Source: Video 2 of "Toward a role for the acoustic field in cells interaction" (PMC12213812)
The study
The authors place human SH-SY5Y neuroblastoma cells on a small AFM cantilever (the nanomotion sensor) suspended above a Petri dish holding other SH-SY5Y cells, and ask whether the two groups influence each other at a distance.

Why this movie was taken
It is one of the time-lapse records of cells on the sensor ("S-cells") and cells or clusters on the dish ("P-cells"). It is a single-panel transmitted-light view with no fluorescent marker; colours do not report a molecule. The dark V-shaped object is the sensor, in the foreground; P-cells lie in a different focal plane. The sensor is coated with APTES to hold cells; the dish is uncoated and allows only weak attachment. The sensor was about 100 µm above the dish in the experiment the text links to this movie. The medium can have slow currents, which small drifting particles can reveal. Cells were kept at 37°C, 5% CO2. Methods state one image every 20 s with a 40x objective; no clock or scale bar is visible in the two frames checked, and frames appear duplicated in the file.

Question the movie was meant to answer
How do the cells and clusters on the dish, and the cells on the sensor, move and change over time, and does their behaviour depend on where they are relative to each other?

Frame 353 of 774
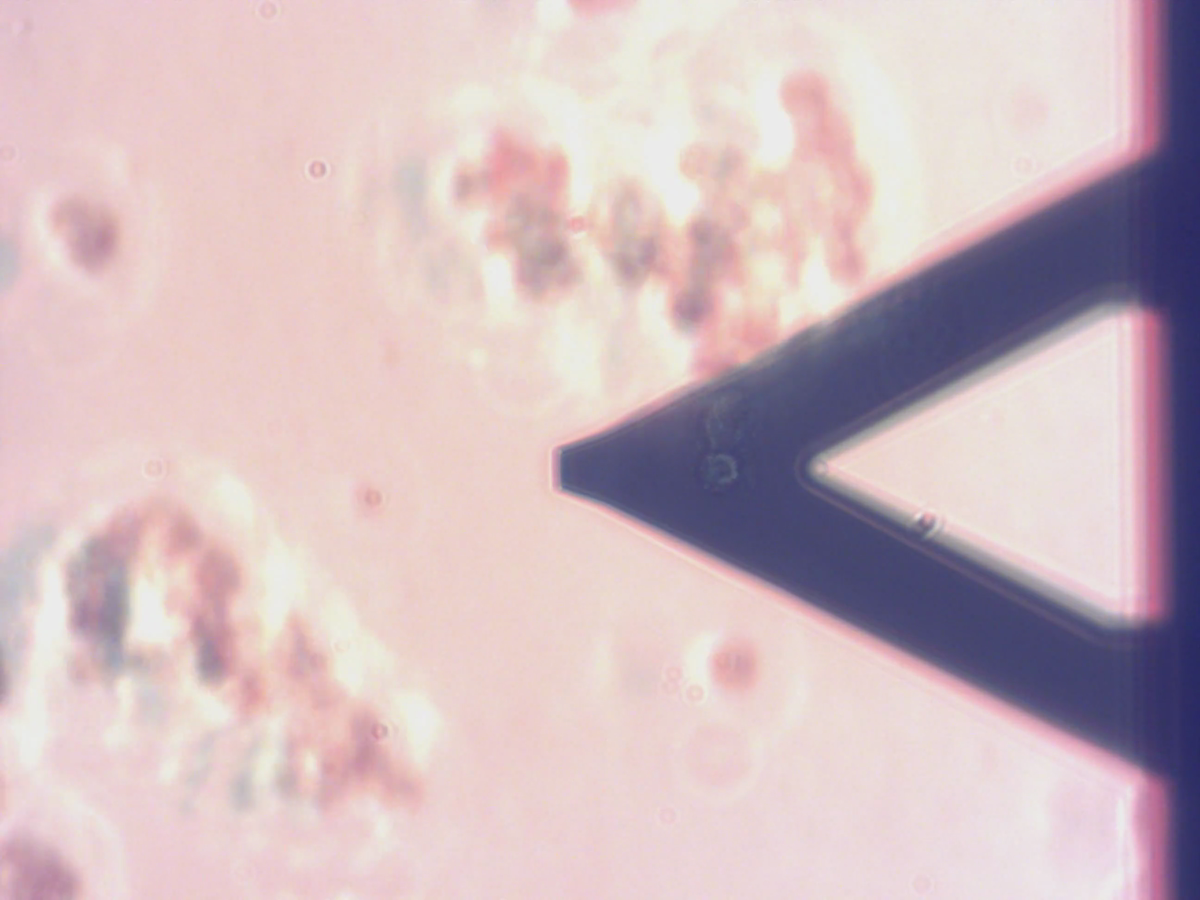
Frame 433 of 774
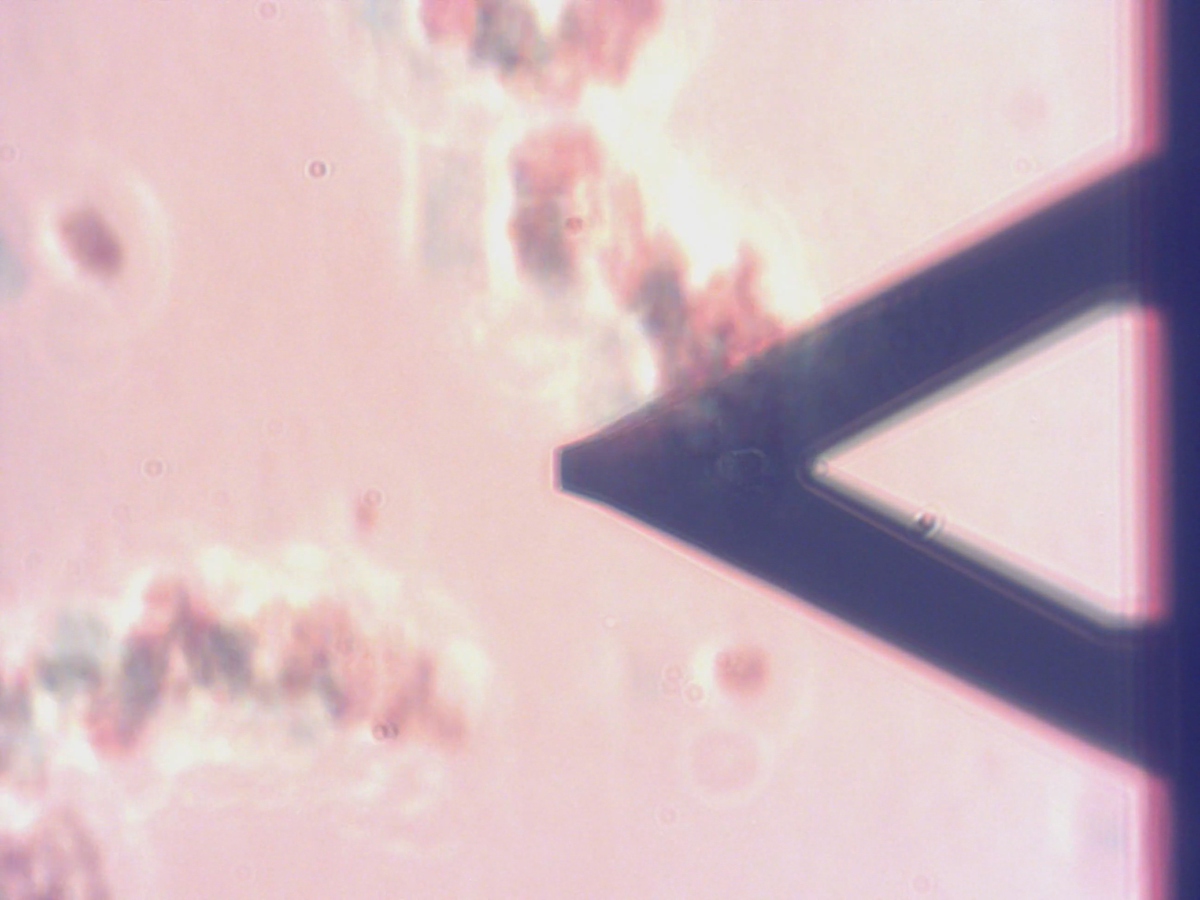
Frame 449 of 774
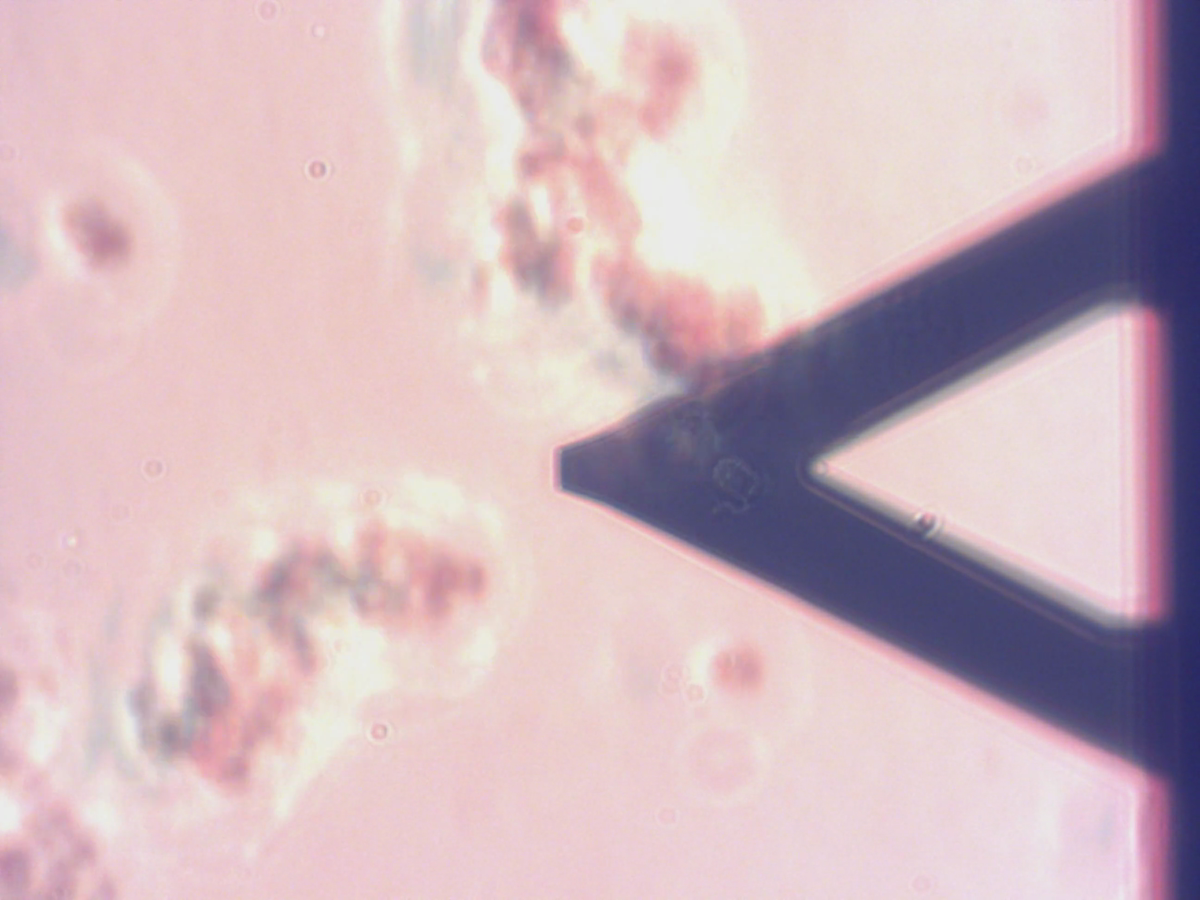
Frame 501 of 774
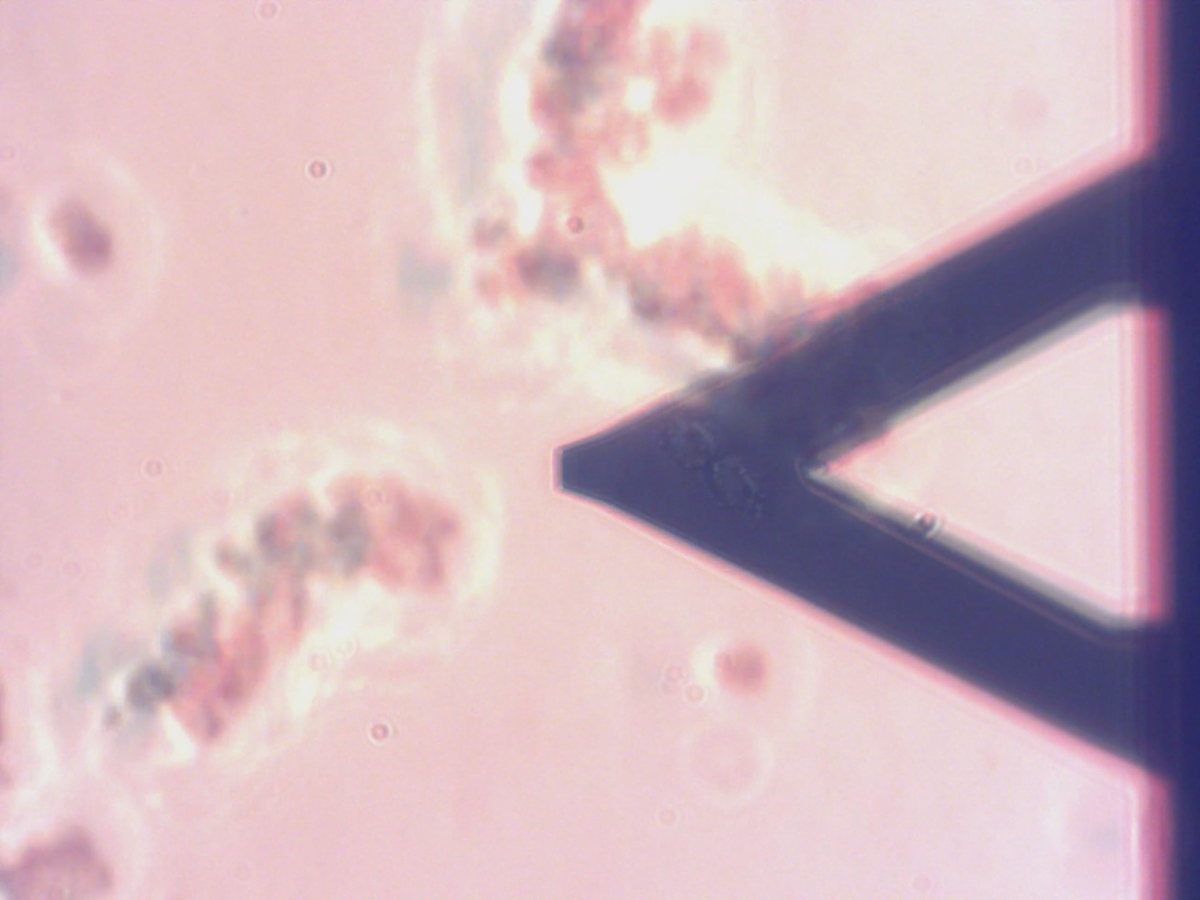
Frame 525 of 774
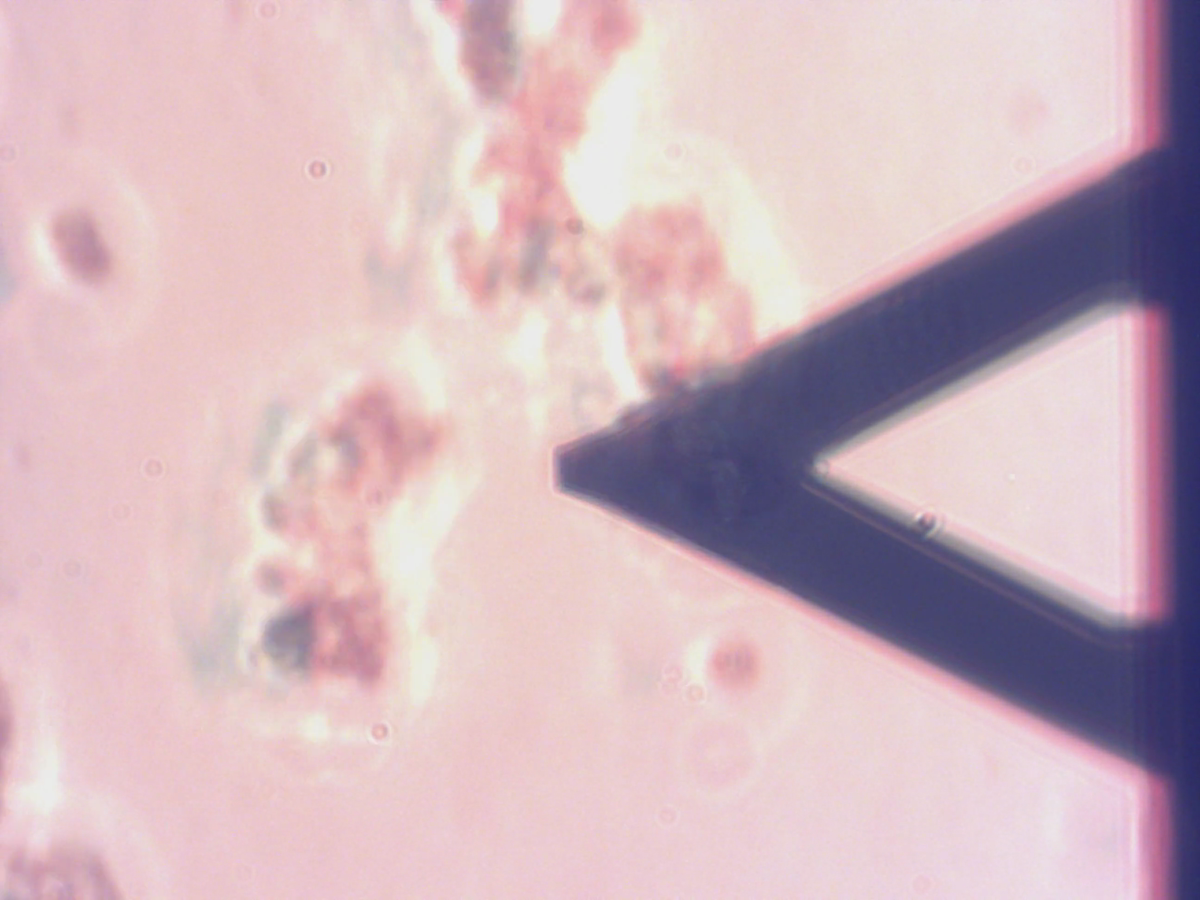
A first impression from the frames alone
One end of a P-cell column stays at the sensor for hours, swinging there and sometimes ending at the tip. Seen: once the aggregate reaches the upper arm, its lower limb stays at or beneath that arm in nearly every sampled view to the end. The far end swings, and the limb slides tipward (567-574, 706-745) and back (596-617, 773). In several views the limb narrows to end at the sensor edge, notably at 706-750. The other large mass has no comparable long stay. Inference: the column may be hinged by a tether or debris strand to the sensor, held by slow flow under the arm, or stuck to the dish there by chance. A physical link would break the assumption that the two populations interact only at a distance. Defocus and the opaque arm hide the contact point.

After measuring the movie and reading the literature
Cell column lingers at and under the sensor
In one movie, one end of a long neuroblastoma cell clump stays beside or beneath the cell-bearing sensor for about half the recording, but it slides along the arm rather than pivoting at one place, and the authors already present this movie as cells reaching toward contact with the sensor.

The tests that would decide whether cells touch the sensor (z-stack, moving the sensor, a bare-sensor movie, a deflection trace for this recording) cannot be run on these files. What follows concerns one clump in one movie.

Neuroblastoma cells on a weakly adhesive dish gather into clumps, and here one end of a long clump stays at the cantilever that carries other neuroblastoma cells. That observation is real: tissue borders the upper arm in 210 of 211 decoded frames from 353 on, against none in an empty interval. It starts near frame 285-330. The other large mass never comes within 40 px of the tip (0 of 211).

The suggested fixed hinge is not supported. The contact centre wanders about 200 px along the arm, tipward and back, and tissue emerges on the opposite edge in 24 of 211 frames and inside the V at 501-507. A hinge predicts a quiet near end; the near end moved 20.4 px against 16.2 px for the far end per six file frames, with a stationary dish cell at 4.5 and a fixed speck at 0. The near end was the faster in 40 of 70 comparisons; the interval includes zero, and one window reversed. So it is no quieter, rather than clearly more mobile. The contact was almost still in 345-429, so a temporary hold remains possible.

Height is undetermined. The near limb carries more fine detail than the far end (0.35-0.40 against 0.26-0.29), which might favour a raised limb, but the measured strip borders the sharp sensor edge. It does not increase during 561-593.

Why the clump stays is also untested. Small particles show little net drift late in the movie, a tracker without a known-flow check. A second mass stayed in its own area for all 211 frames without a sensor above it, so long residence occurs elsewhere too. In the only other movie, a compact cluster lingers at the tip with departures, but no column does.

The paper already reports the event. It cites Supplementary Movie 2 for clusters that partially detach and move toward direct contact with sensor cells, timed in the Fig. S3 legend at 170-200 min. At 20 s per file frame that is about 510-600, overlapping the under-tip episode. Figures 1-4 were viewed; the S3 image could not be displayed. Thus physical contact is the authors' own claim, not a hidden flaw. Only the sliding of the near end, in this one column, is added here.

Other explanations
(1) Fixed tether or hinge to the sensor: predicts a quiet contact end; not seen (near larger in 40 of 70), and the end slides and passes under. About 0.07; a long slack strand or a temporary hold in 345-429 is not excluded. (2) Fixed anchoring to one dish site: same prediction, about 0.05; repeated re-sticking possible. (3) Held by flow under the arm: small-particle links give little mean drift after 353 (y,x 0.7,-2.5 then 2.1,-0.6 px per 2 file frames, errors about 1), but this tracker had no known-flow check, so flow is not excluded. Authors' bare-sensor control (three tracked specimens, legend only) reports unaltered paths. About 0.15. (4) Authors' reading, partial detachment and direct contact at 170-200 min (about frames 510-600): timing fits the 539-583 under-tip episode; limb detail higher than elsewhere is compatible; no rise at that time and no height information. About 0.3, overlaps with a sliding contact. (5) Chance residence of a large slow aggregate: the other mass stays in its own region in 211 of 211 frames with no sensor over it (SD 38 and 53 px), so long stays in one region occur elsewhere. Possible; n=1 each, so no preference can be tested.

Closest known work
PMC12213812 (source, opened): same movie and event, read as vertical detachment and contact; it does not measure residence or sliding in it. Left as new: only the description that the near end slides and is no quieter than the far end, in one column. PMC8074759 (passages opened): floating A549 cells cling by actin protrusions; shared theme of cohesion off the substrate, different cells, no sensor. PMC7388971 and PMC10409706: abstracts only, nanomotion review and SH-SY5Y aggregation; neither opened.

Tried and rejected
Global-threshold kymograph gave false contact everywhere; replaced by a baseline-subtracted one with an empty-interval null. Lower-mass distance in a check was wrong (sensor-edge pixels) and its centroid included neighbours; replaced by the largest component. Motion script failed, rerun without a usable stationary check, then with two. Sharpness tests are confounded by the sensor edge. Earlier statement that S-cell blurring shows tissue below the sensor is withdrawn. In-plane sensor shift is at most about 0.1 px, but this does not report vertical bending. Video_1 adjacent frames are not identical. Searches on bridging aggregates found nothing closer.

